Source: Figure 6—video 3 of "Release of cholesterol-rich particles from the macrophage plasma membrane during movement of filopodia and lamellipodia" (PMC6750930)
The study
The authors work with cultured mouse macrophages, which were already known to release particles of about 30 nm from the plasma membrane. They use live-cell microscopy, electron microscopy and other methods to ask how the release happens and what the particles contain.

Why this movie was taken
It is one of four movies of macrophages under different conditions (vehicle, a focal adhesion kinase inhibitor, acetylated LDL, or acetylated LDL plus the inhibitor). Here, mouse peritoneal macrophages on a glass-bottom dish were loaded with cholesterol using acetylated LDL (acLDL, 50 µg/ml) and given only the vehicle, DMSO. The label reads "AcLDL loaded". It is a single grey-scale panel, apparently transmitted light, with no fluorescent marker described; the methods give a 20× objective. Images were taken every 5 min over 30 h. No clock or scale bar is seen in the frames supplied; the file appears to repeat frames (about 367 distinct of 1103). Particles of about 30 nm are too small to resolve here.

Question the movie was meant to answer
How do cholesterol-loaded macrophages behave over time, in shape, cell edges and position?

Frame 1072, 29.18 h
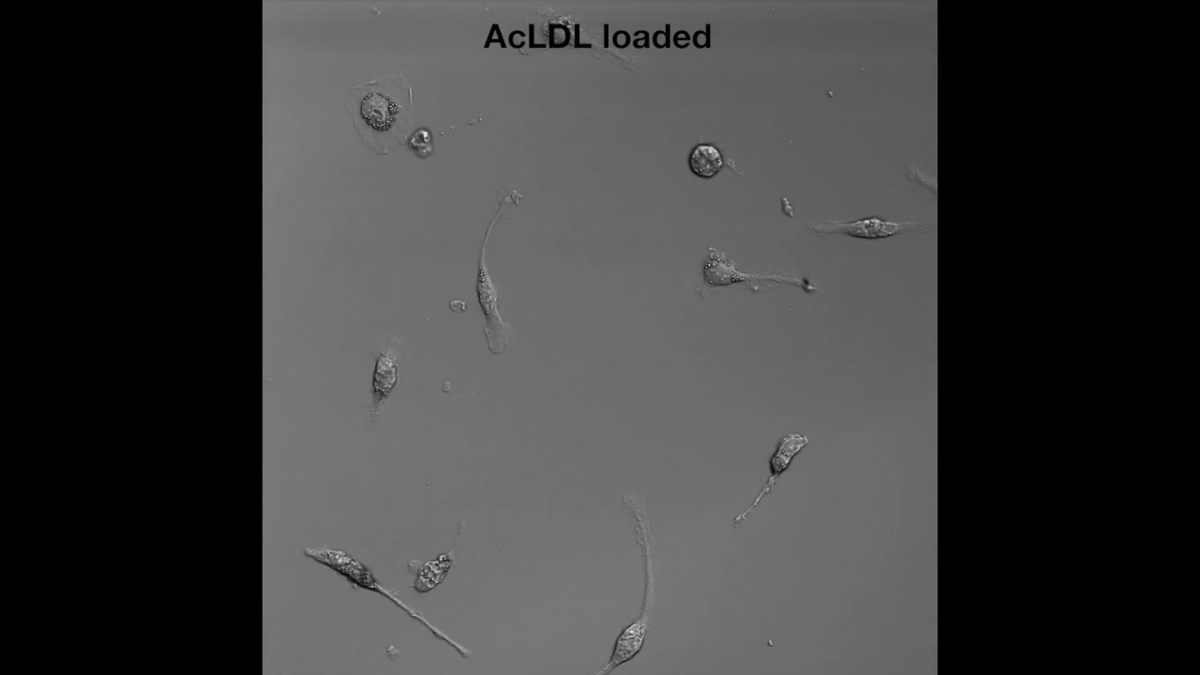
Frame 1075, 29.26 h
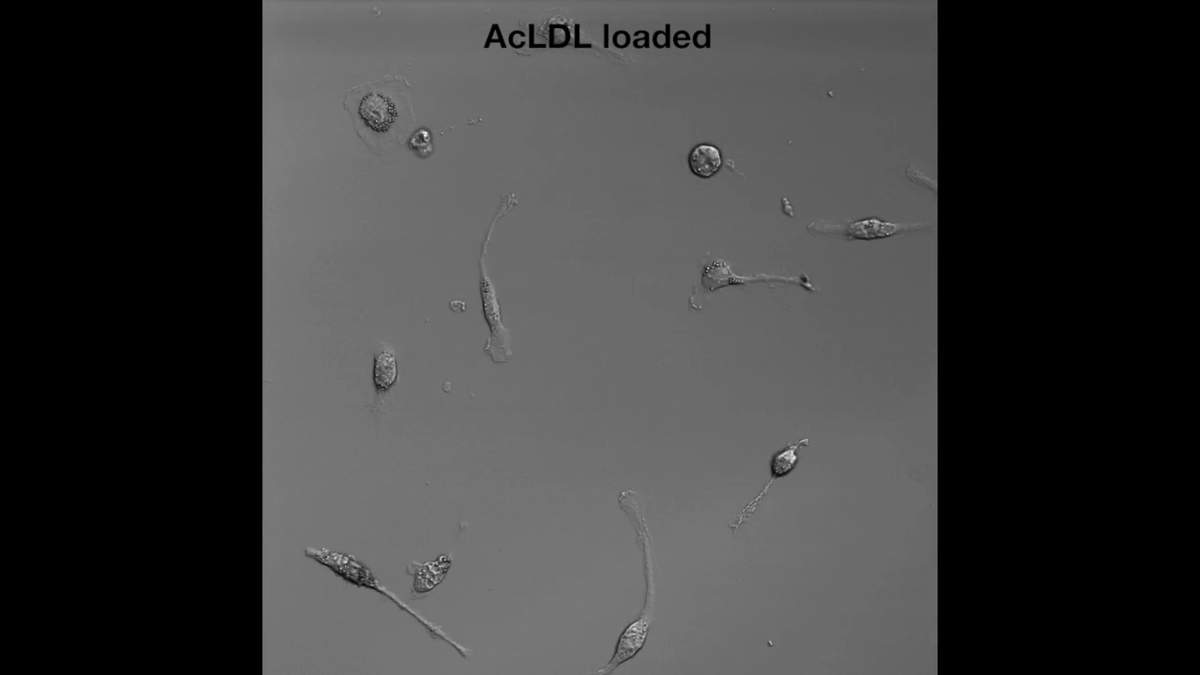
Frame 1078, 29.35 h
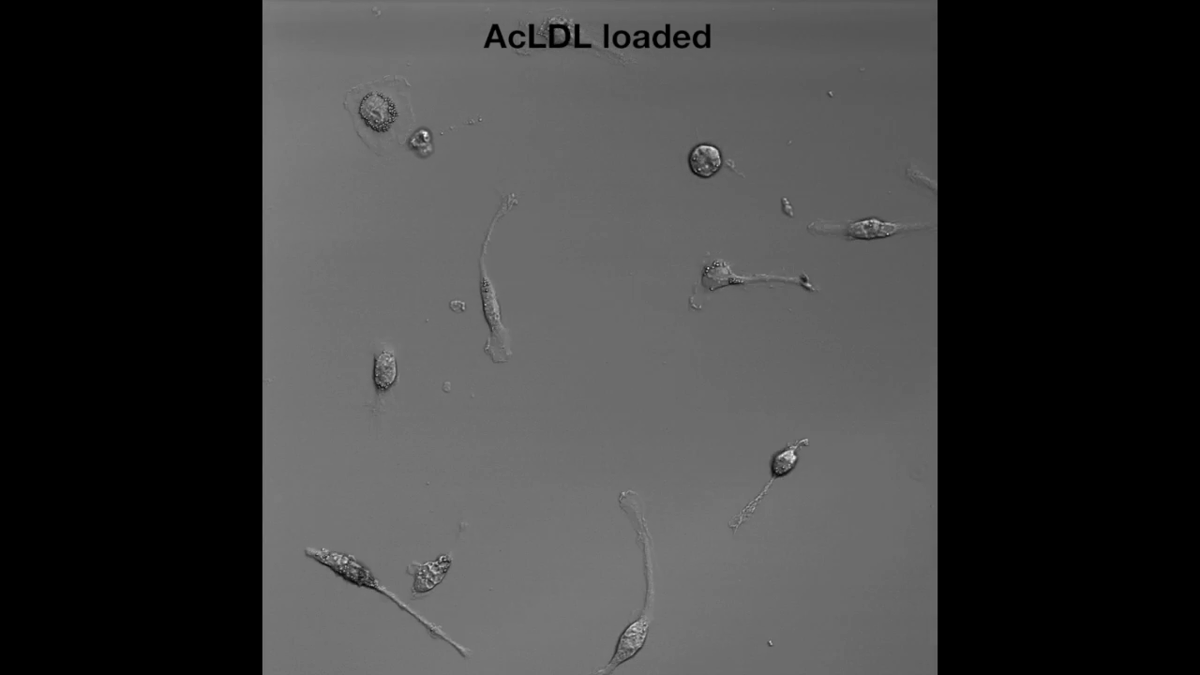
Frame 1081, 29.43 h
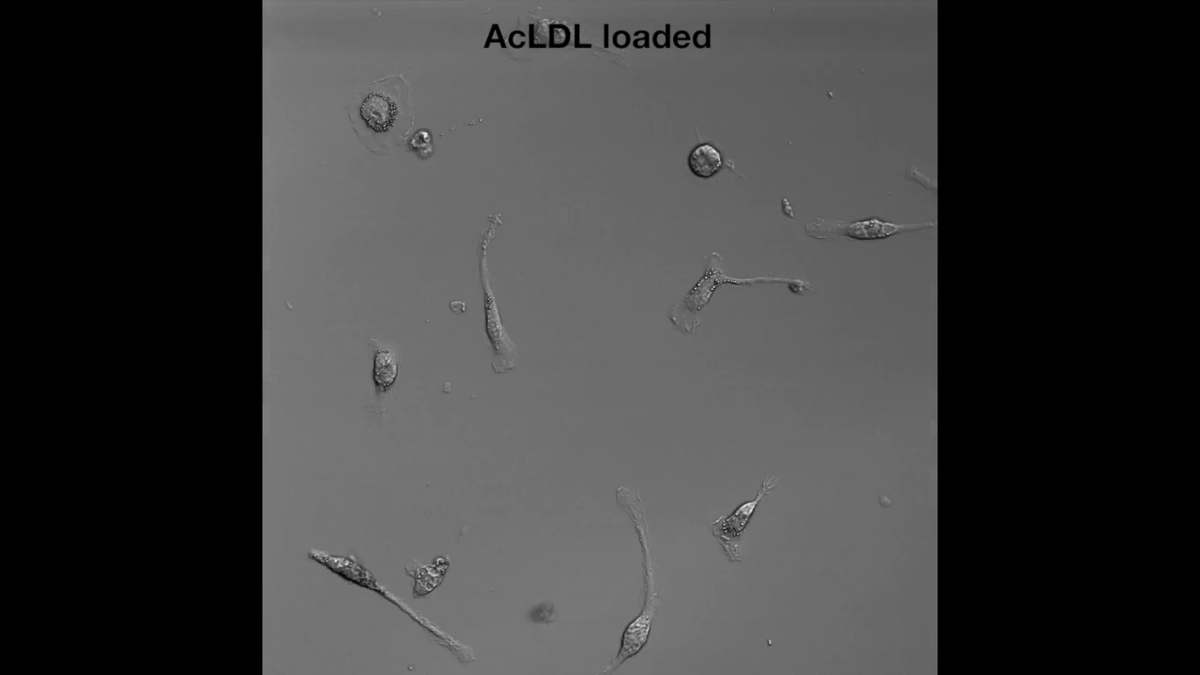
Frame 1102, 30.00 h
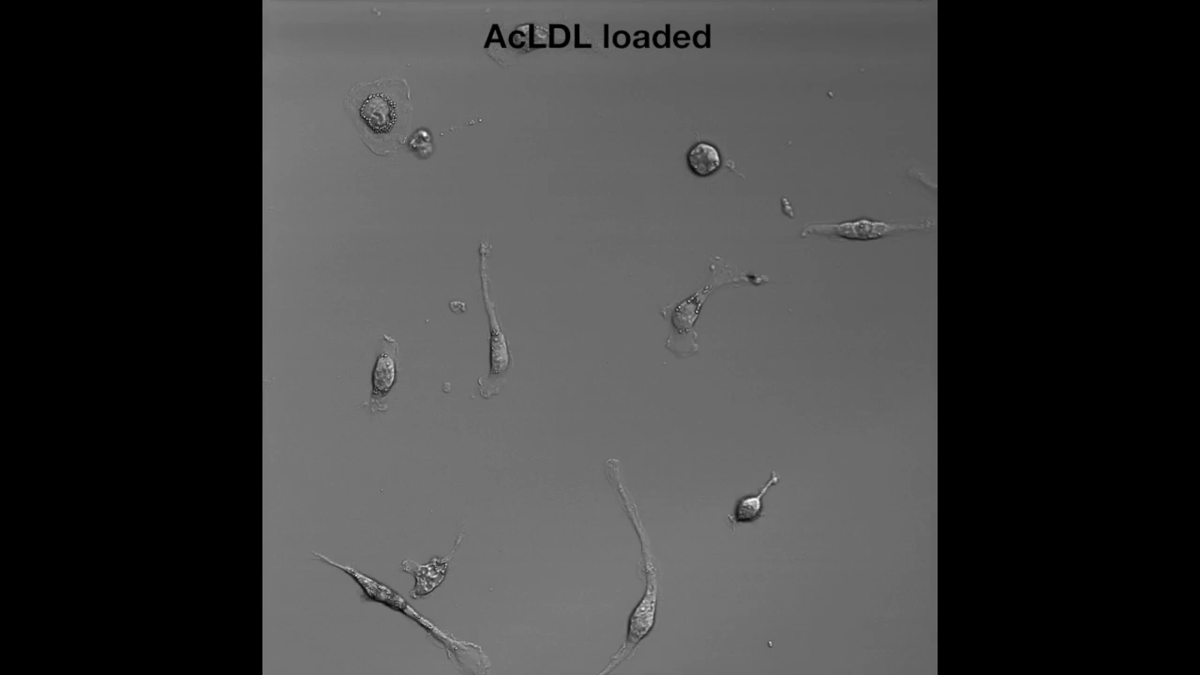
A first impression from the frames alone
A dark, dense package sits at the distal tail tip, away from the cell body. Earlier the dark granules stay at the tail neck or around the body. At 26.57 and 27.41 h a distinct dark body sits at the tip of the process on one side. From 29.13 to 30.00 h, after the body has changed ends, a dark body marks the tip on the other side. This does not fit the simple idea that cargo always follows the body. The cell may strand cargo at a pinned tail end during reversals, which could lead to reabsorption or to release of a large, lipid-rich fragment (inference). Micron-scale disposal from tails would be a different route from the 30 nm particles. A debris speck stuck to the tail or a thick folded tip could look the same.

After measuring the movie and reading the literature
Macrophage carries one dark lump between its ends
The dark "package" at the tip of this macrophage's tail is one lump that was already with the cell when it came into view about six hours earlier; it slides to and fro along the cell and is not seen to be shed, and it is probably debris stuck to the outside.

What is untested comes first: no label, no z-stack and no view of how the lump joined the cell. Whether it lies outside the membrane, and what it is made of, is inference. Everything here is one lump on one cell in one movie.

The first reader saw a dark package at one tail tip at 26.57 and 27.41 h, then at the other tip from 29.13 h, and suggested that the cell strands lipid-rich cargo there, perhaps to shed it. The lump is real, but its history argues against that reading.

Followed through 120 distinct time points, it is one object. It is already by the cell's tail when the cell comes in from the right edge at about 20.0-20.3 h, six hours before the reported sighting. It crosses the body, at times sticks out past the outline, rests at the tail neck, and moves to the body front. When the cell turns at about 26 h, the body runs away and leaves the lump on what is now the tail tip. It did not form there, and it is distinct from the small, sharp granules.

Nor does it stay. From 27.17 to 28.42 h it slides about 113 px along a process whose far end hardly moves. The body then reverses past it, and the lump stays still for half an hour on the new tail before being drawn along. No release is seen by 30 h. Stage drift is at most 1 px.

The best account, about 70%, is debris or a dead-cell fragment stuck to the outer surface: it is often out of the granules' focal plane, overhangs the edge, seems to roll, and resembles loose debris in the movie. Against it, the lump lies within the outline in some frames and moves to the front of the body at about frames 839-890, which simple rearward flow does not predict. An internal residual body or attached cell fragment remains possible.

A detector that found the lump in 6 of 8 late frames found no true match in the other 3 Figure 6 movies, but it is blind over thick cell bodies. Nothing ties the lump to cholesterol loading.

The paper uses this movie only to say that loaded macrophages stay mobile; elsewhere it describes a live macrophage carrying a dead one. Movement of surface-bound beads toward the cell centre is established.

The lump began to leave the old tail about 1.3 h before the body reversed, but in only 1 of 2 reversals. That is at most a lead.

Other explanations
Intracellular residual body or large phagosome, about 15%: for, it stays with the cell for 9.7 h, lies within the outline at times and can move to the body front; against, it hangs past the outline and often sits in a different focal plane from the granules.
Attached bulge or fragment of this or a neighbouring cell, about 12%: for, a second cell touches at the frame edge where the lump is first seen; not excludable in transmitted light.
Folded, out-of-focus tail tip, about 1%: the lump travels about 100 px from the tip and is seen on the body before and after.
Sorting to the tail for shedding, about 2%: 0 releases in 9.7 h, existed before the tail position, and left the tip toward the body. Release after 30 h is untested.

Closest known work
PMC5299216 (opened in part) is the nearest: beads stuck to the lamellipodial surface of Swiss 3T3 fibroblasts are carried from the edge toward the nucleus by actin flow. Same: object moving from a cell end toward the body. Differs: coated 1 µm bead, fibroblast, fast imaging; here an unidentified lump on a macrophage at 5-min intervals, which also moved toward the front at times. What is left as new: only the to-and-fro travel of one lump through cell reversals.
PMC6750930 (opened in part): a live macrophage carrying a dead one; other cell type and purpose.
PMC2518865 (abstract only): directed movement of virus particles along filopodia and retraction fibres of HeLa cells.
PMC9023195 and PMC11187097 (abstracts only): migrasomes grow on retraction fibres and are released; this lump was present earlier, moves back and is not released.

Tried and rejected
A first unanchored tracker drifted onto other dark spots (about frames 785-811 and 935-967) and was replaced by an anchored one. A simple dark-minimum detector was swamped by the shaded edges of round cells in all three other movies shown. A slower thin-process version returned no output, and a faster one worked but missed 2 of 8 known frames. The automatic body marker is wrong at about frames 835-891, where a neighbour merges with the mask, so no body distance from that stretch is used. The on-mask test of a check is partly circular and is not used as proof of attachment. Searches for macrophages dragging debris at the uropod or carrying uningested corpses gave no direct match.

